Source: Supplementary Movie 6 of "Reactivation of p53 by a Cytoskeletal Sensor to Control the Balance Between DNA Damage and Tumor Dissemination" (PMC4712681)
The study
The authors ask how actomyosin contractility, oxidative stress and DNA damage are linked in human melanoma cells, and whether this link bears on how the cells move. PIG3 (TP53I3) is a p53-induced protein with oxidoreductase activity and a role in the DNA damage response.

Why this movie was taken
To look at cell movement inside a living tumour. A375M2 human melanoma cells stably expressing GFP and overexpressing wild-type PIG3 were grown as subcutaneous tumours in nude mice and imaged by two-photon intravital microscopy in the anaesthetised mouse, about 50 µm deep on average. The matching control, empty-vector cells, is a separate movie. Green is GFP in the tumour cells. The faint magenta signal is not identified in the available text; it may be collagen second harmonic, but this is unsure. Single panel; the printed clock runs from 0 to about 1 h 10 min over 15 frames, so about 5 min per frame. Scale bar 20 µm. The colour bar beside the clock is labelled Time.

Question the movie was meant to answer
Do tumour cells overexpressing PIG3 move within the living tumour, and if so how much and in what manner?

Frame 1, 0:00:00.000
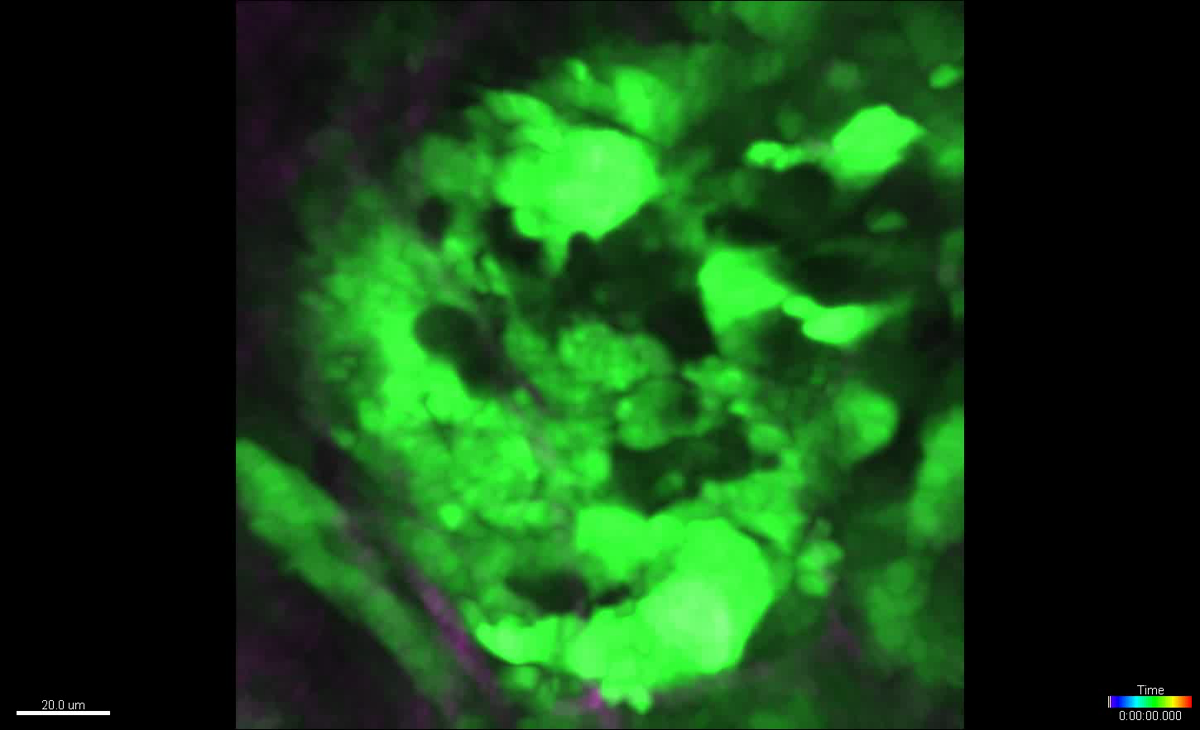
This is a human melanoma growing under the skin of a living mouse, where GFP fills the A375M2 tumour cells while host cells, vessels and matrix remain largely unlabelled. A375M2 cells are known from other work for rounded, amoeboid migration: Rho–ROCK signalling drives myosin II to contract the actin cortex, pressure pushes out blebs, and cells squeeze through tissue with little adhesion. Here they overexpress PIG3, a p53-induced oxidoreductase tied to oxidative stress and DNA damage responses. The movie asks whether cells with this burden still move inside the tumour, and whether they do so by blebbing, by elongating or not at all.

At the start, the tumour cells form a crowded nest, with fibre-like signal, possibly collagen, along its margin. GFP content differs widely between cells, probably through expression and depth. Bright bodies with lobed outlines sit at opposite ends of the nest: a rounded one about 30 µm across, and a crescent roughly 65 µm long that is probably several packed cells whose borders are lost in saturated signal. A few cells near the looser side are angular or drawn out, one ending in a tapered tail. Between them lie small, rounded lobes a few micrometres wide, which could be blebs, cell fragments or dying cells. Dark gaps may hold host cells, vessels or fluid. Shape alone cannot show migration; displacement over the coming frames must.

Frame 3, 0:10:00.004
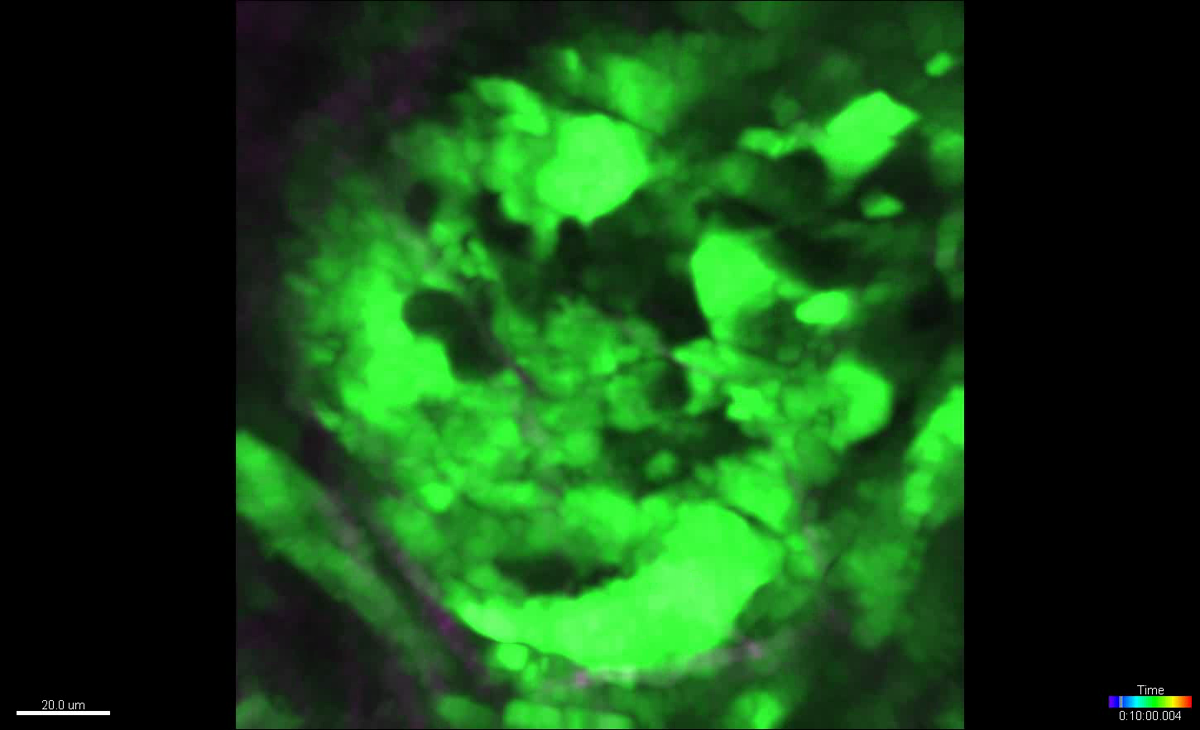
The tumour cells mostly hold their places relative to one another in these ten minutes. The nest, its dark gaps and the bordering fibres shift together by roughly 3–5 µm, as tissue does when it relaxes or slowly settles under the microscope, so this is not migration. The imaged depth also seems to have changed: fibre-like signal now appears beneath the large crescent-shaped cell mass while lobes at its edges fade. The smoother outline there and the dimmer flank of the large cell at the opposite end therefore cannot be read as bleb retraction.

The angular cell keeps its shape and neighbours, but the tapered tail and the thin link of the small cell beside it fade, through retraction or by leaving the plane. The best candidate for local activity is in the nest's centre, where a tiny bright spot at five minutes is followed by a lobed body about 10 µm wide. It could be a protruding cell, a fragment or something rising into view; no cell body has yet clearly travelled.

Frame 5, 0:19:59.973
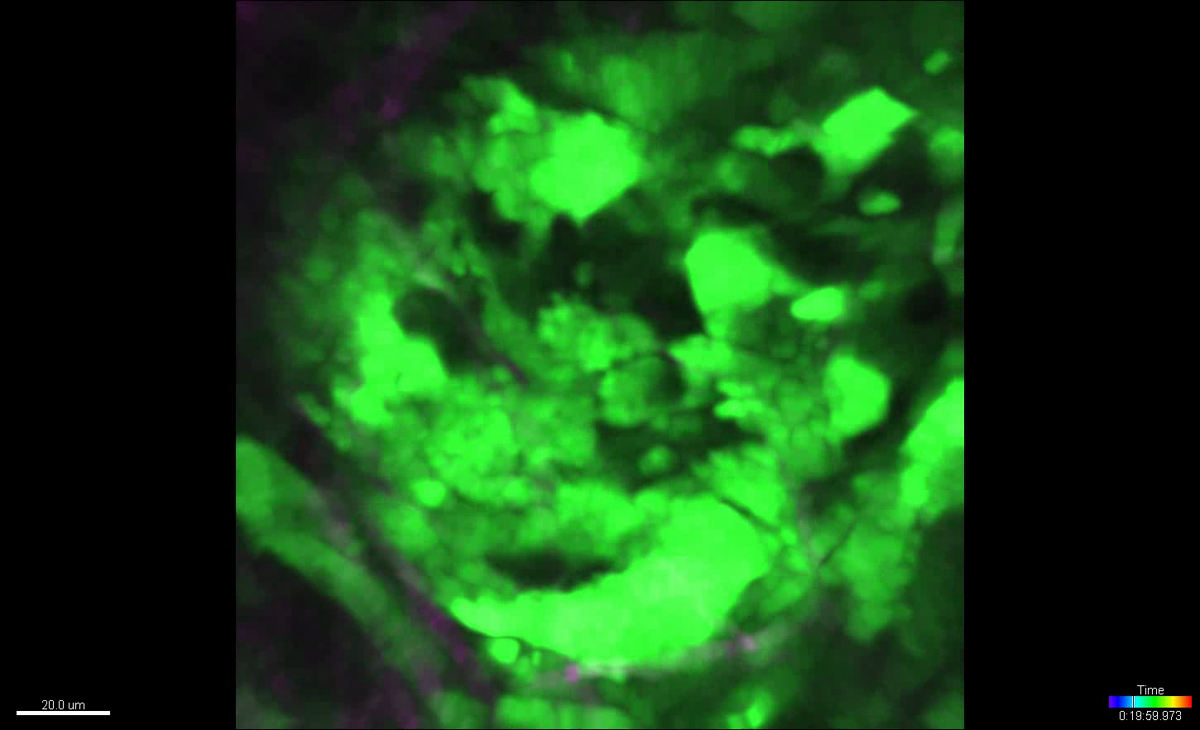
The tumour cells still hold their positions: the angular cell, its small neighbour and the large rounded cells keep their spacing while the whole field drifts together by about 1–2 µm. No cell body migrates, even though open-looking gaps lie next to several of them.

What changes is the texture of the nest. Within the first five minutes, a finely lobed cluster at its centre and a broader one toward its lower edge become brighter and sharper, while the flank of the mass beside the kidney-shaped gap dims and a nearby fibre fades; all then stay much the same. Such simultaneous changes fit another slight shift in depth better than coordinated contraction. The small lobes may be surface blebs on stationary cells, or fragments. Blebs in other cells typically swell within 10–30 seconds and retract over 1–2 minutes (PMC4632591), so five-minute sampling cannot tell a persistent lobe from a succession of blebs.

The lobed body flagged earlier has thinned into a few short pieces, which weakens the idea of a cell advancing there; it may have retracted or left the plane.

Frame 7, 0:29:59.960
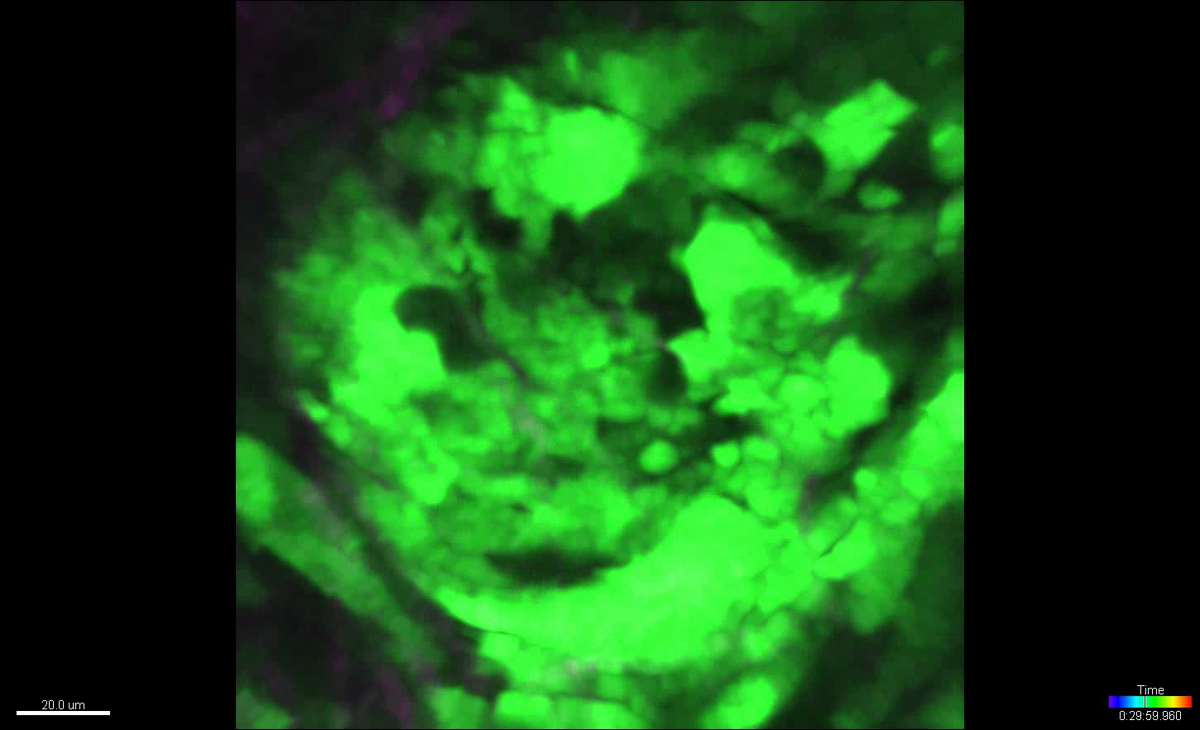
The tumour cells still do not travel. The large angular cell, the rounded cell near it and the dark gaps keep their spacing to within a couple of micrometres, so these PIG3-overexpressing cells have shown no clear migration in half an hour.

Most of the change comes in the last five minutes. Rounded lobes roughly 5–10 µm wide sharpen beside the crescent-shaped mass, which appears to broaden, and near the rounded cell, while the central cluster loses definition and the fibre beneath the mass fades. Growth or blebbing could add lobes, but would not readily explain changes across the whole nest; a shift in the imaged depth probably does. The view is not returning towards the start: it moves further from the opening one, as if successive planes of a still nest were being crossed. The lobed body that had thinned into pieces also regains its earlier outline in the same place, which fits a stationary structure coming back into the plane better than a cell protruding twice.

The angular cell's small oval neighbour now blends into a broader lobe, so its earlier isolation is weak evidence for retraction. Some local bleb activity could still be hidden here.

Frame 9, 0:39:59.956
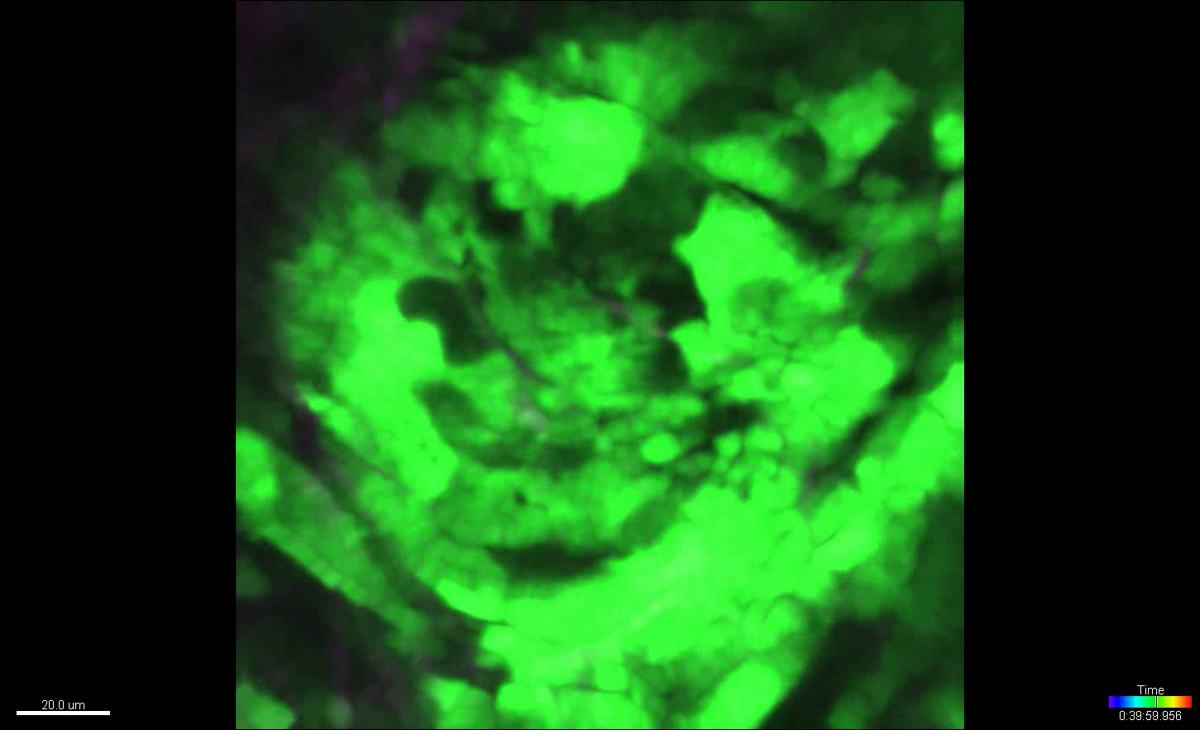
The tumour cells remain in place through forty minutes: the angular cell, the rounded cells and the kidney-shaped gap shift together by about 2 µm, and the small round body below the angular cell keeps its position among its neighbours. None advances into the dark spaces beside it.

The nest's apparent shapes do change, progressively over both five-minute steps. The mass beside the kidney-shaped gap gains a bright lower extension next to a newly clear dark space, and the lobes near the angular cell merge into a more continuous body. Meanwhile an angular cell near the nest's looser edge and its small oval neighbour dim as an elongated body beside them brightens. Spreading could produce one such change, but opposite changes across the nest more likely reflect continuing slow depth drift.

Fibre-like signal leading to the pointed corner of the cell below the angular one, already faintly visible at thirty minutes, becomes sharper. If it is collagen, that corner may be anchored there, but the contact could be mere overlap.

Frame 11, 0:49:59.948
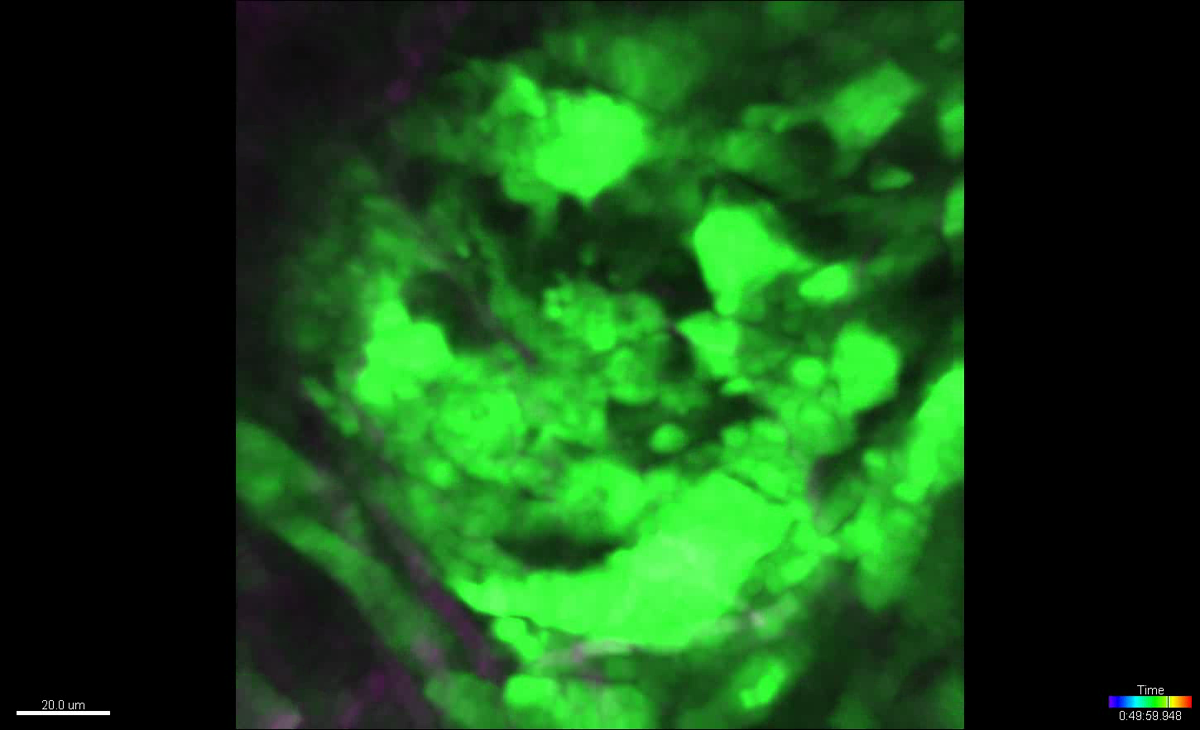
The tumour cells still do not migrate. They hold steady for the first five minutes, then the nest changes abruptly in the next five. The mass beside the kidney-shaped gap loses its lower extension, the angular cell narrows and regains a separate oval neighbour, and the lobes beneath the crescent-shaped mass give way to a bordering fibre. The new view most resembles those of 20–25 minutes, so the imaged depth has probably jumped back towards an earlier plane; cells are unlikely to retract and rebuild the same shapes together. The rounded cell, the small round body and the gaps keep their order, with offsets of only about 1–3 µm.

Finely lobed clusters reappear in the centre, along with a ring-like lobed body near the mass beside the gap. They could be blebbing or fragmenting cells, but one frame cannot show bleb cycling. The fibre signal at the pointed cell's corner dims in the same jump while the corner remains. Because the plane changed at that moment, this neither supports nor rules out anchorage there.

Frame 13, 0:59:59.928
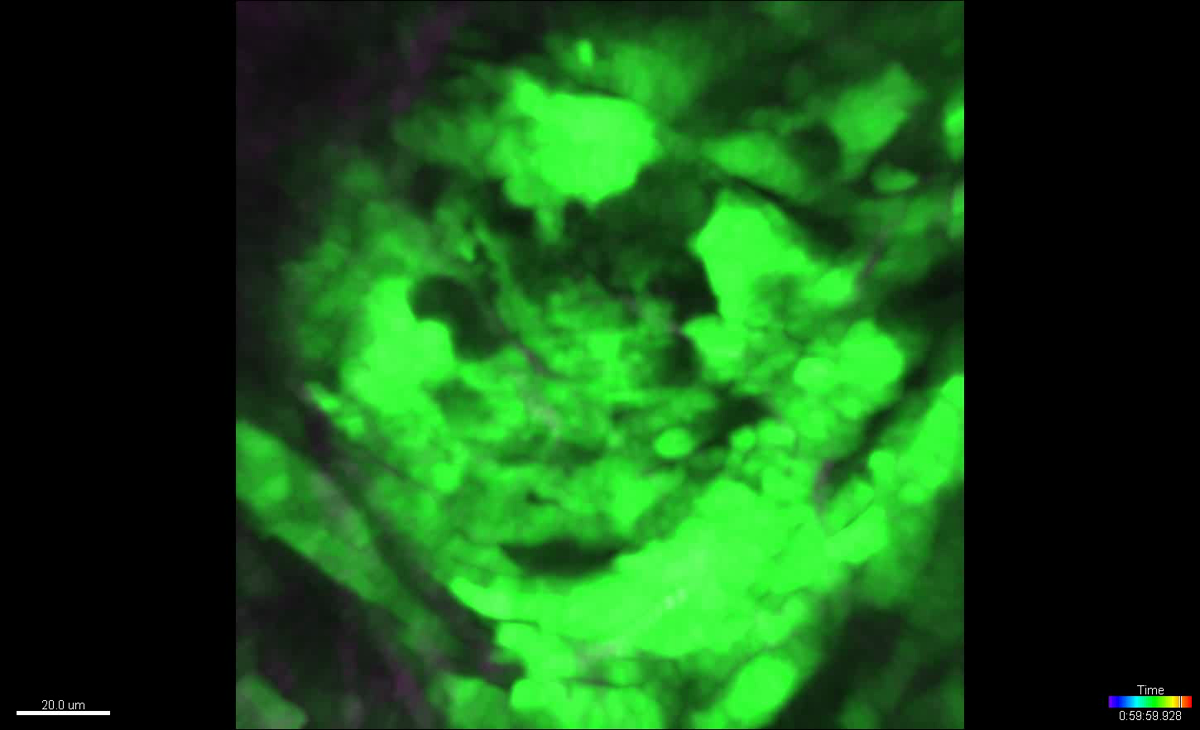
The tumour cells still stay put after an hour. The small round body, the kidney-shaped gap and the crescent-shaped gap keep their arrangement with offsets of only about 1–3 µm, so no cell body has migrated.

The nest's appearance changes steadily through both five-minute steps. The crescent-shaped mass broadens along its outer flank as the bordering fibre fades, the angular cell widens into its oval neighbour, and the elongated body near the looser edge brightens again, each passing through an intermediate state at 55 minutes. This combination resembles the 30–45 minute views, so the tissue has probably slid back towards that depth; cells spreading in concert would be a less likely cause.

The finely lobed central cluster and the ring-like body lose definition together, and GFP signal partly fills the dark space beside the small round body. Bleb retraction or a cell entering that space is possible, but the simultaneous changes elsewhere make either weakly supported. Local blebbing therefore remains unresolved, while the lack of net displacement holds.

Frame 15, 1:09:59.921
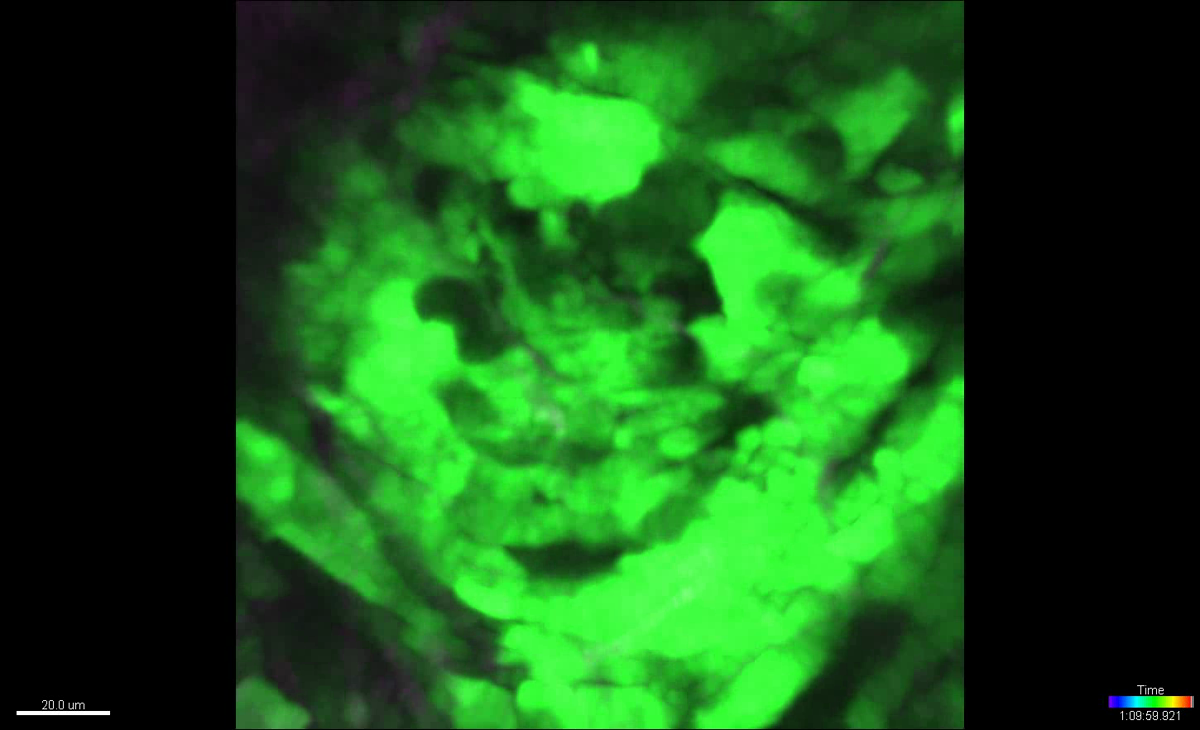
The tumour cells finish the movie where they began. Over these ten minutes the rounded cell, the angular cell and both gaps keep their order and shift together by only about 1 µm. The nest is nearly still, with small, even changes in both five-minute steps. The small round body stands out less from its surroundings, lobes along the crescent-shaped mass blend together, and the mass beside the kidney-shaped gap gradually regains its lower extension next to a clearer dark space. These are slight continuations of the trend already under way, so slow depth drift again explains them better than spreading. Neighbouring cells show no displacement relative to each other that exceeds this drift.

No cell body has clearly migrated in 70 minutes. PIG3 could contribute by weakening contractility: in other work on melanoma cells, reactive oxygen species made by PIG3 lower active Rho by way of ARHGAP5 (PMC4905421), which would reduce the myosin II drive for amoeboid movement. Crowding could also hold cells still, so the effect of PIG3 can only be judged against the empty-vector control.

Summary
These A375M2 melanoma cells form a crowded nest in living tissue. From other work, Rho–ROCK-driven myosin II pressurises the cortex of such cells, producing blebs and rounded, low-adhesion movement. Here the PIG3-overexpressing cells held their places for 70 minutes. The rounded cell, the angular cell and the gaps ended roughly 7–8 µm from where they began, shifting together as moving tissue would. Their relative positions changed by only a few micrometres, with the cells toward the looser side creeping up to about 5 µm relative to the rounded cell, gradually and in concert.

Apparent shapes changed more. The view drifted steadily away from its start for 40 minutes, jumped back at 50 to resemble 20–25 minutes, then slid forward again. The crescent-shaped mass was smooth beside a fibre at 20 and 50 minutes, but broad and lobed at 40 and 70, and the angular cell lost and regained its separate oval neighbour on the same schedule. Because distant cells changed together, shifts in imaged depth explain this better than repeated spreading and retraction. Small lobes suggest blebs or fragments, but bleb cycling was never resolved. The movie reports neither myosin activity, oxidative stress nor DNA damage.

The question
The movie answers this partly. It shows no clear migration: at 0, 20, 50 and 70 minutes the rounded cell, the angular cell and the kidney-shaped gap keep the same arrangement, and no cell body clearly enters an adjacent gap. In the separate empty-vector movie, by contrast, a GFP-positive body appears to travel about 20 µm in 20 minutes past stationary neighbours, and nothing comparable is seen here. That fits reduced motility with PIG3, and PIG3-derived reactive oxygen species are reported to lower active Rho (PMC4905421).

The comparison is limited, because the control field is looser and richer in fibres, so crowding could account for part of the difference; several tumours and matched regions are needed. The manner of any movement remains unanswered. Cells moving in depth could be missed, and five-minute sampling is too slow for blebs, which in other cells expand in 10–30 seconds and retract in 1–2 minutes (PMC4632591).

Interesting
Finely lobed clusters lie among smooth cells, clearest at 0, 20 and 50 minutes. They could be blebbing cells or dying fragments; I am unsure which. Imaging every 10 seconds with a membrane marker and a caspase reporter would separate them.

The kidney-shaped gap persists throughout, with tumour cells fitted around its rounded edge. It may hold an unlabelled host cell or GFP-poor tumour cell, or be a vessel; confidence is low. Injected dextran would reveal perfusion, and a macrophage reporter or nuclear dye would reveal cells.

A GFP-positive band runs alongside the nest, separated by a cleft containing fibre-like signal, in every frame shown. Matrix could be confining the nest or guiding an elongated strand of tumour cells. The arrangement is fairly certain, its function is not. Confirming collagen by second harmonic spectrum, then tracking cells in full volumes before and after local collagenase, would test whether matrix holds them still.

